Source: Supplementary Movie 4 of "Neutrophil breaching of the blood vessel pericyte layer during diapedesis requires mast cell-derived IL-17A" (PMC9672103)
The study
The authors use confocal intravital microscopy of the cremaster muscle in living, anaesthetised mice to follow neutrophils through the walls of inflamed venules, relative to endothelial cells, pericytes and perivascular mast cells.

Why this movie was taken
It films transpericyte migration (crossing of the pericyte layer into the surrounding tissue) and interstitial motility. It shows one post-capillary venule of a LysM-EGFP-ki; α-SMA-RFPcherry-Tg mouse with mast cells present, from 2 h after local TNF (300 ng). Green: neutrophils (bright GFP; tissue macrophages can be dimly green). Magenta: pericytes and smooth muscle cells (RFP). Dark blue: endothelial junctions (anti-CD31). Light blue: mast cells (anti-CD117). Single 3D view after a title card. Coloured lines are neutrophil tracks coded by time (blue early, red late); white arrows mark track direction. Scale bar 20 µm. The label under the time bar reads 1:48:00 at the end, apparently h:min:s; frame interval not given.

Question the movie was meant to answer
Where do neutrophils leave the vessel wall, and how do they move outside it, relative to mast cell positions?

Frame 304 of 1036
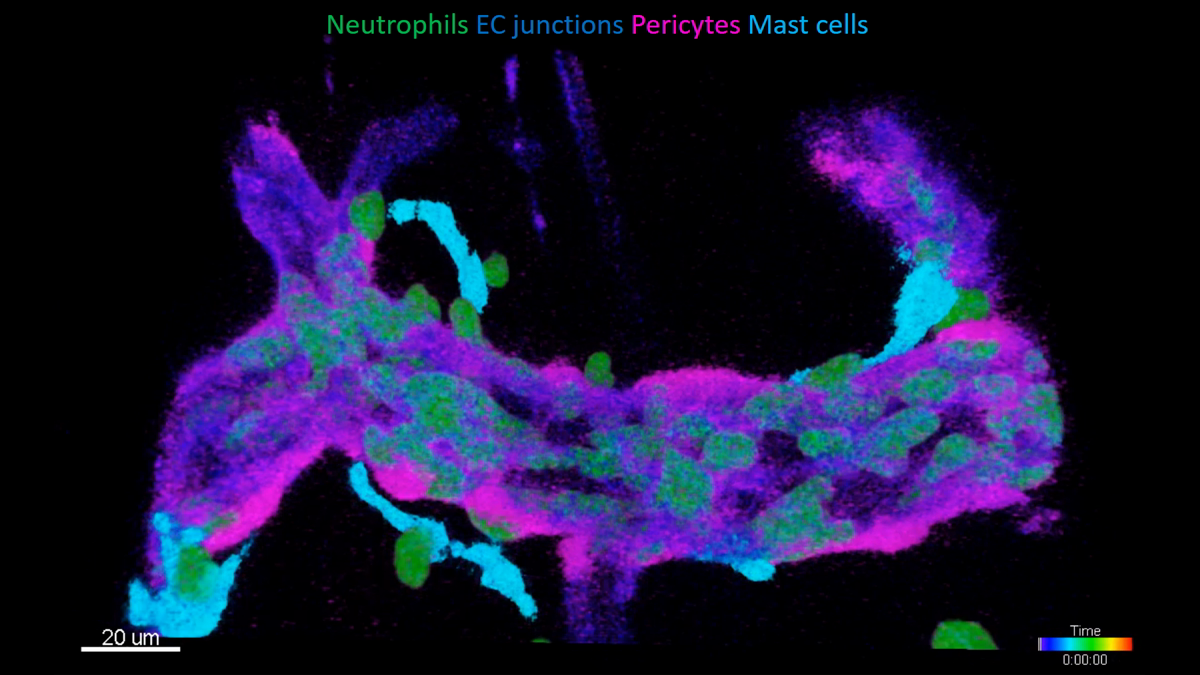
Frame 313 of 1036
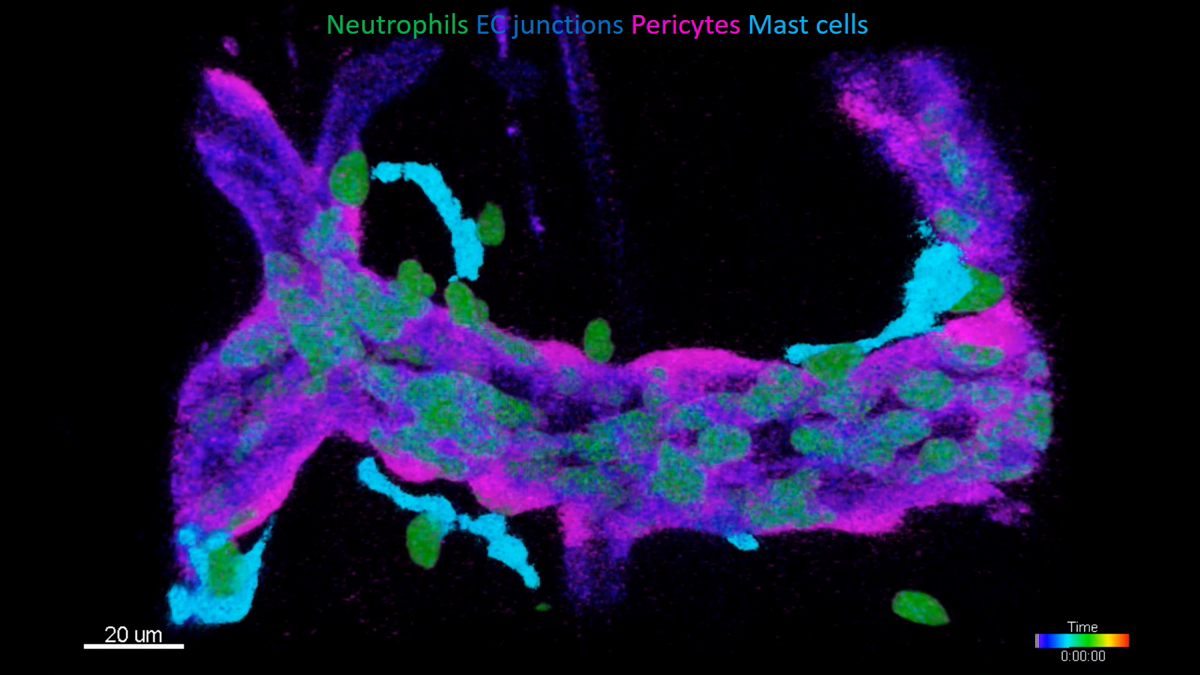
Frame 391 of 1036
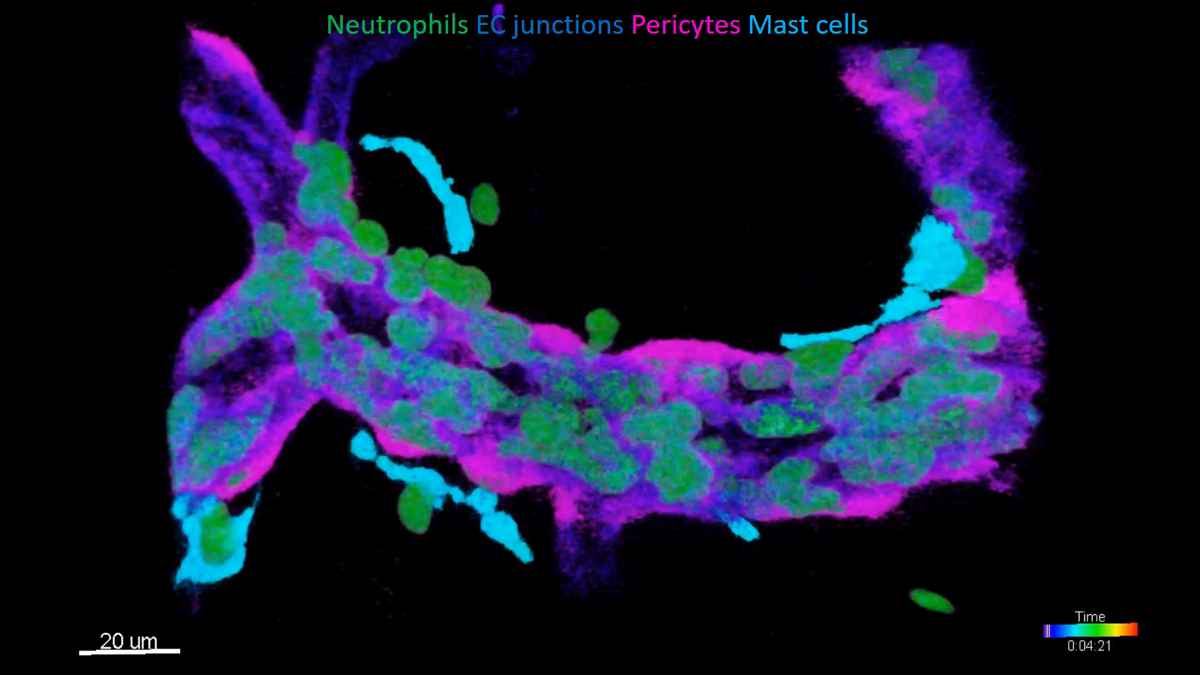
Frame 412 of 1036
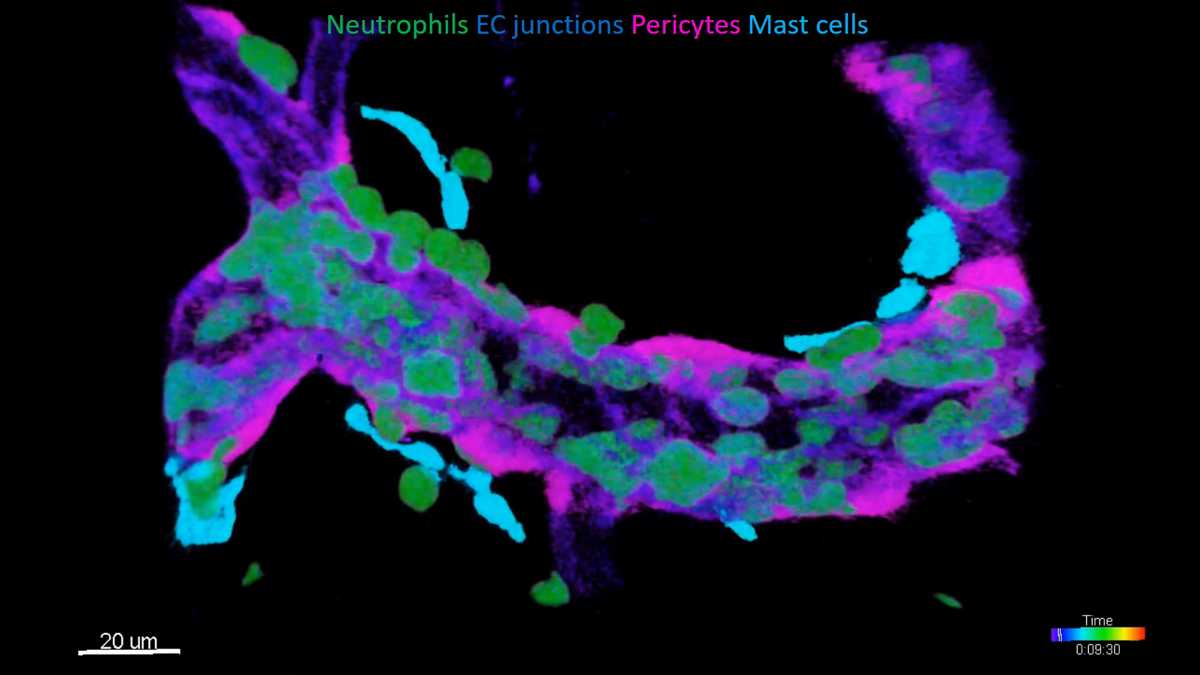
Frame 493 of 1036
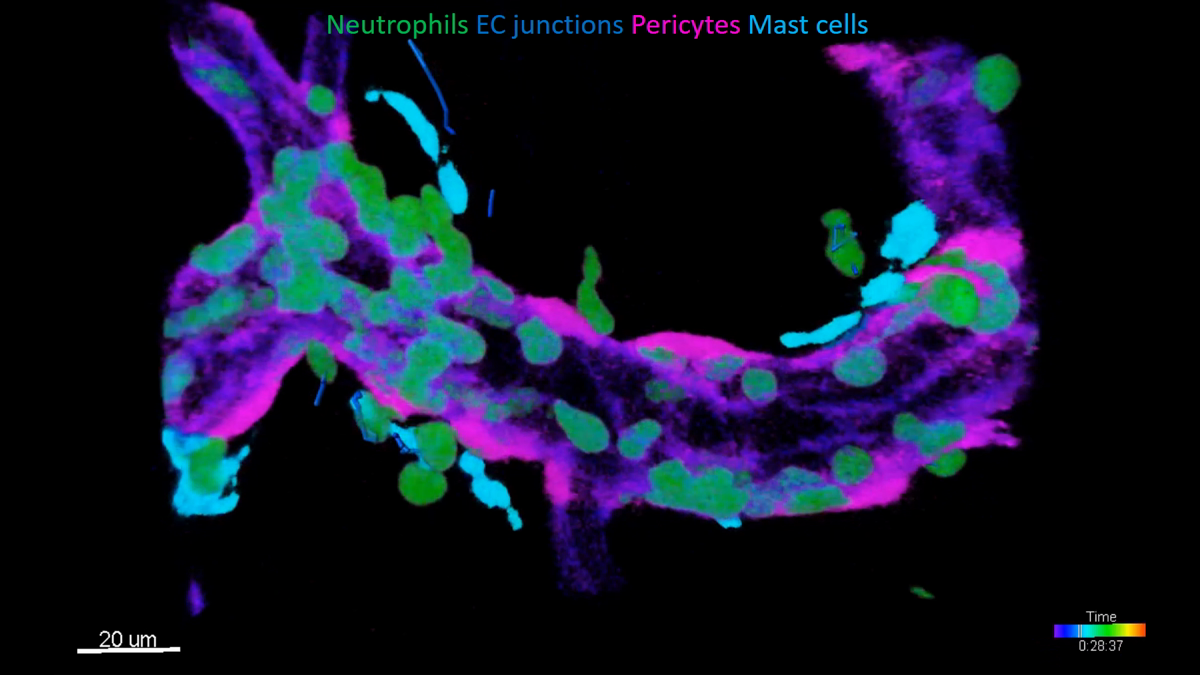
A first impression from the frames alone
Long interstitial paths run roughly parallel to capillary-like strands, whichever exit the neutrophil used. The displacement arrows from the branch-side, mid-wall and curved mast cell sites point in broadly the same direction (820). Thin CD31-positive strands in the same interstitium (304 to 412, and again at 575 to 613) have a similar tilt. In muscle, capillaries generally run along the fibres, so the shared direction could be contact guidance along fibres, matrix or capillaries instead of attraction toward or release from mast cells. The notes raise a tissue corridor but do not link it to the visible strands.

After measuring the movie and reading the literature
Long neutrophil trips only partly follow capillary direction
In one inflamed mouse muscle venule the arrows summarising four of five long neutrophil trips point within 8 degrees of a nearby thin vessel's direction, but only two of those five winding routes follow it step by step, all five cells left from the same side, and why the arrows agree was not tested.

Tests that the claim needs but could not be run come first: no fibre or collagen channel exists, the depth of strand and cells is unknown, and only the cells drawn by the authors have tracks. The cause of any alignment is therefore untested.

The first reader saw neutrophils travelling parallel to thin capillary-like strands after leaving the wall, from any exit. The strands are real: in seven frames the main one leans 13-16 degrees left of vertical. Four of five long displacement arrows lie within 8 degrees of it, the fifth 28 degrees off. As a statement about arrows, the impression is right.

The paths agree less well. Step by step, 3 of 7 digitised tracks align with the strand, all beside the left mast cell; 4 of 7 do not. Of the five long tracks, 2 align. The mid-wall cell runs sideways, crosses the strand in projection and then turns up; the two right-hand cells make their late runs 54-67 degrees from vertical. The measure does find alignment where present (0.94 in one left track).

'Whichever exit' fails: 5 of 5 long arrows begin on the upper wall. Of all 13 arrows, 7 are within 15 degrees and 6 are 28-56 degrees off.

Some measurements go against a sceptical reading. The left tracks share the strand's axis closely, the pooled steps have an axis only about 6 degrees from it (R = 0.32, not tested against chance), the long arrows fit the strand better than the local wall normals, and a simple exit-cone model rarely reproduces the agreement (p = 0.002; post hoc, normals by eye). I lowered my probability for this.

Drift is similar in direction but 3-9 um against arrows of 40-55 um, so it biases without creating them. Four of five long tips lie near the picture's top edge. The strand fades in and out, which suggests that it lies at the edge of the imaged depth.

Movie 5, by eye an adjacent part of the same venule, shows no preferred axis over 59 steps: 0 of 1 testable movies repeat it, although the strand itself is out of view there. Three other opened movies show no interstitial tracks in the sampled frames.

The source paper does not analyse interstitial heading in the passages, figure and supplement texts examined. Guidance along capillary pericytes after exit is known from TNF-inflamed skin (PMC6530229).

My inference, at about 55%, is that end-to-end arrows, one-sided exits, a truncated field and slight drift explain most of the shared lean. Guidance across the whole pocket is not supported; a local corridor on the left stays open.

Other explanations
1) Contact guidance along capillaries, muscle fibres or matrix across the whole pocket (about 18%). FOR: 4 of 5 long arrows within 8 deg; 3 of 7 tracks aligned; exit-cone p = 0.002. AGAINST: 4 of 7 tracks not aligned; one crosses the strand; right-hand tracks stay about 10 um or more from it in projection; no axis in Movie 5. Untested: fibres, depth, contact.
2) Local guidance on the left only, along the elongated mast cell, side branch or a corridor there (about 17%). FOR: 3 of 4 left tracks aligned, pooled +0.69. AGAINST: one site; mast cell, branch and strand slope alike, so they cannot be separated.
3) Distant chemical gradient toward the upper side (about 7%). FOR: 5 of 5 long tracks go there. AGAINST: less tissue is visible below; right-hand steps run obliquely. Untested.
4) Drift alone (about 3%). FOR: similar direction. AGAINST: 3-9 um against 40-55 um.

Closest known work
Nearest opened: PMC6530229 (review, passages read), which summarises Stark et al. 2013 (not opened): in TNF-inflamed skin, neutrophils and monocytes leaving venules use capillary and arteriolar pericytes as pathways. Same: TNF, LysM-GFP, movement along capillaries after exit. Differs: skin, direct pericyte contact, MIF/ICAM-1; here no contact is shown. Left as new: at most a few aligned tracks in cremaster at one site.
PMC7393769 (passages read): Th1 cells follow collagen and fibronectin fibres in inflamed skin. Same: contact guidance. Differs: T cells, fibres imaged.
PMC9672103 (source, passages read): mast cells steer exit sites; no capillary alignment found.
PMC11196655, PMC6850085: search abstracts only; appear to concern wall crossing.

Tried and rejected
Drift as sole cause: too small. Exit-cone test (p = 0.002) goes against my reading; I give it limited weight because the five tracks were chosen after the fact, normals were drawn by eye, and field edge and drift were left out. Whole-movie registration is disturbed by early focus jumps, so local windows were used. Strand depth could not be read from the opening rotation. The step metric finds alignment where it is visible (+0.94 in one left track). The Movie 5 null treats steps as independent and uses a rotated single projection. Vertices and arrows were digitised by hand in projection; the short right-leaning upper arrow at the branch (20 deg) has no separately digitised path.

